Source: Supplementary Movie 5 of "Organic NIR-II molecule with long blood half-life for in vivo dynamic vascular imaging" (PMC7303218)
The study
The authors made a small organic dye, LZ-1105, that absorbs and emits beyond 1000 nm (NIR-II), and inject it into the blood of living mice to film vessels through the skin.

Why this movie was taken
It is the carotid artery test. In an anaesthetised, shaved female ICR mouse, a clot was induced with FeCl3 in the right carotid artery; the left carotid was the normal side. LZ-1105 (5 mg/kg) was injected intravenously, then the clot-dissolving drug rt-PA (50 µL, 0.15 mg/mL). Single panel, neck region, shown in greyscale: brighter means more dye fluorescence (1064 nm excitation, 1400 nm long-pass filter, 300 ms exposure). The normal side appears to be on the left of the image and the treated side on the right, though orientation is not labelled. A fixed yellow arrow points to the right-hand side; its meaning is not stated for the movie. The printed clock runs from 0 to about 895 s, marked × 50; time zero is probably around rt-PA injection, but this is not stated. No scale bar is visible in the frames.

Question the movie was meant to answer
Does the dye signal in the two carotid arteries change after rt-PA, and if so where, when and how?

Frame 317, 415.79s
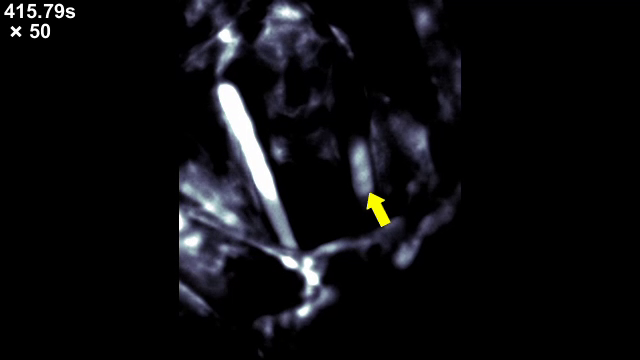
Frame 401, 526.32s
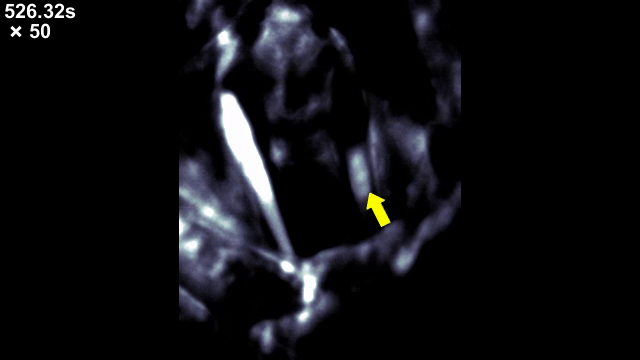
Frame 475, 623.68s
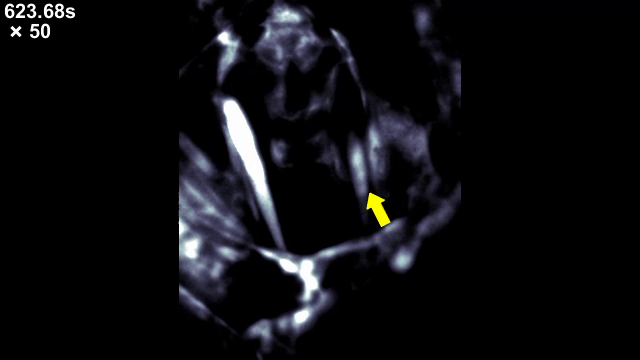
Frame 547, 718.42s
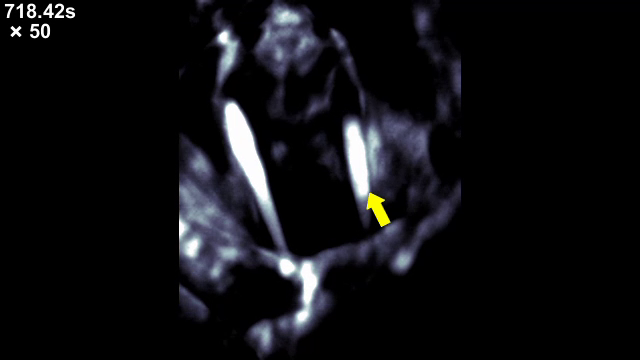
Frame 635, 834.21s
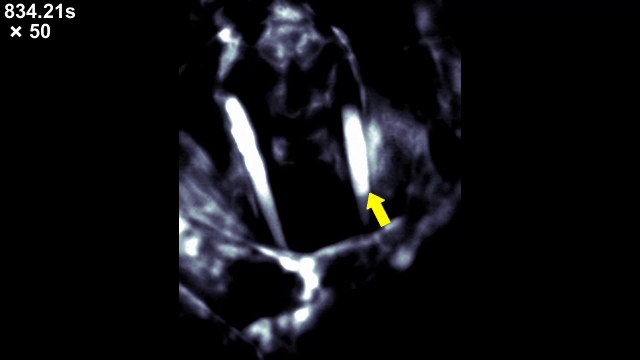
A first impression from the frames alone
The treated artery opens in reversible jumps before it stays filled. Frames: after minutes of slow gain, the segment nearly saturates at about 542-547 s and loses about two-thirds of its signal by 553 s. It surges again at about 671 s, falls at 674-676 s, surges by 682 s, dips at 684 s, then holds from about 689 s. The neck is displaced equally at 676 and 682 s, yet the signal differs nearly twofold, and the normal carotid does not swing with it. Established: in injured arteries, plasmin weakens fibrin while platelets can re-aggregate, so cyclic flow is known. Inference: a channel or clot flap was switching between nearly open and nearly closed states, and opened once the clot weakened past a threshold. The 553 s fall is less certain because the neck jerked.

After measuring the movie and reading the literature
Clotted neck artery flickers before staying filled
While a clot drug worked in one mouse's neck artery, the dye signal there surged and fell back three times within seconds before it stayed high, which breathing and movement do not explain, although the film cannot show whether blood flow itself stopped and started.

The treated carotid does not fill smoothly. In one artery of one mouse, 3 rise-and-fall events stand out after motion correction, at 547, 671 and 682 s; the same detector finds none elsewhere after 205 s, apart from one flag at a fitting join. After minutes of slow gain the segment brightens from 62 to 98 grey levels by 547 s and is at 31 by 553 s, then settles near 50. The lowest frame falls on a breath or jerk, so the lasting loss is 40-48%, not two-thirds. From 668 s it goes 54, 107, 74, 75, 122, 138, 101, 123, 146, then stays high.

Several tests for the cause could not be run: Doppler flow, platelet and fibrin labels, saline controls, unclipped data, a second animal. The other movies contain no carotid.

Breathing accounts for most ordinary flicker, but position and sharpness leave a scatter of about 3 levels while the surges exceed it by up to 66. At 676 and 682 s the neck lies within 0.2 px and is similarly sharp, yet the signal differs 1.84-fold. The stub below the arrow swings too. The normal carotid is partly saturated, so I measured its unsaturated pixels: they do not double, though they and nearby veins carry a small same-order residual, at most about 12% in that carotid. The two later events are secure. The first rise is also real, but its fall coincides with a neck shift and dimming of the normal carotid, so it may be partly movement.

The best reading is unstable reopening: dye-filled blood enters, is partly lost, and enters again before a stable channel remains. The film shows dye, not flow. The low state is dim, not empty. The thin headward vessel gives mixed evidence: the whole line does not follow the later surges, its lower part does weakly, and it brightens after the first fall. A blind pocket or calibre change would look similar. Flap, plug and threshold are untested.

The paper says signal increased continuously to 12.12 min and plots a smooth recovery; its stills skip the reversals. The movie's brightness disagrees between about 9.2 and 11 min, though 'flux' may be another quantity.

Intermittent patency is known: reocclusion in rt-PA-treated mouse FeCl3 carotids, cyclic flow and reocclusion in rat carotid, platelet-driven cycles in dog coronaries. The rat study saw no major changes after reopening. What remains is one seconds-scale image sequence that the source did not mention, useful as a caution about its linear recovery rate.

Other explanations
1. Filling and emptying of a blind pocket, or wall distension, without through-flow (about 15%). For: blunt head end; whole thin headward line does not follow the second group. Against: its lower part has small same-order residuals (2.4 to 7.0 SD, at most about 10 levels), and the line brightens as the segment dims after 553 s (57 to 70), which could be headward discharge or the posture shift.
2. Calibre change or vasospasm (about 8%). For: half-maximum width 15.8 px in frame 411 and 13.4 px in frame 425, both unsaturated. Against: swings within 2.6 s are fast for smooth muscle (established knowledge).
3. Movement, depth or overlying muscle. For the 553 s fall about 25% that it is mainly this: the vein area shifts up to 4 px at 547-565 s and the unsaturated normal carotid falls too (84 to 70, up to -4.9 SD). For 671-689 s about 5%: matched positions give different signals.
4. Breathing sampled out of step (about 3%). It moves the signal by about a quarter, but in frames 513-519 sharpness is nearly constant (7.9 to 7.5) while T goes 74, 75, 122, 138.
5. Display scaling, splice or laser change (about 2%). No repeated kept frames. The shared residual is at most about 12%.
6. Dye bound to fibrin: the dye brightens with fibrinogen, so signal may not equal blood volume. Fast reversals argue against bound dye alone (inference).

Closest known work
Nearest: PMC3832438 (opened): mouse FeCl3 carotid clot, rt-PA and saxatilin, ultrasonic flow meter. Same: model, artery, drug, and reocclusion that becomes rarer with dose. Different: flow traces, not dye imaging; the timed reocclusions read are for saxatilin and come tens of minutes later.
PMC4629197 (opened): rat crushed carotid, tPA, Doppler. Same: cyclic flow before occlusion, recanalization then reocclusion in 2 animals. Different: scored every 30 min; no major flow changes once vessels reopened, which speaks mildly against routine instability.
PMC3096575 (opened): dog coronary Folts model. Same: platelet plugs form and break off. Different: no thrombolytic, other species and vessel.
PMC7303218 (source, opened). No NIR-II study found in the searches describes reversible filling during carotid lysis. What is left as new: a seconds-scale image sequence from one animal.

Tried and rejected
Repeated frames (none among kept frames). Head, normal-carotid or vein-area motion and sharpness as the cause (fail at 671-689 s and do not account for the 547 s rise). Normal carotid as a simple control (partly saturated; replaced by its unsaturated pixels, which show a weak shared component). Thin headward vessel as a downstream readout (identity unknown; whole line and lower part disagree). Added dye versus brightness gain (pairs disagree; clipping). Even frames (not decoded). Three other movies (no carotid; the reversal score there is set by injection, motion and scene cuts). A fourth detected event at 689.5 s (a window-join artefact). My earlier idea that a pocket withholds its surges from the headward vessel (not supported by).

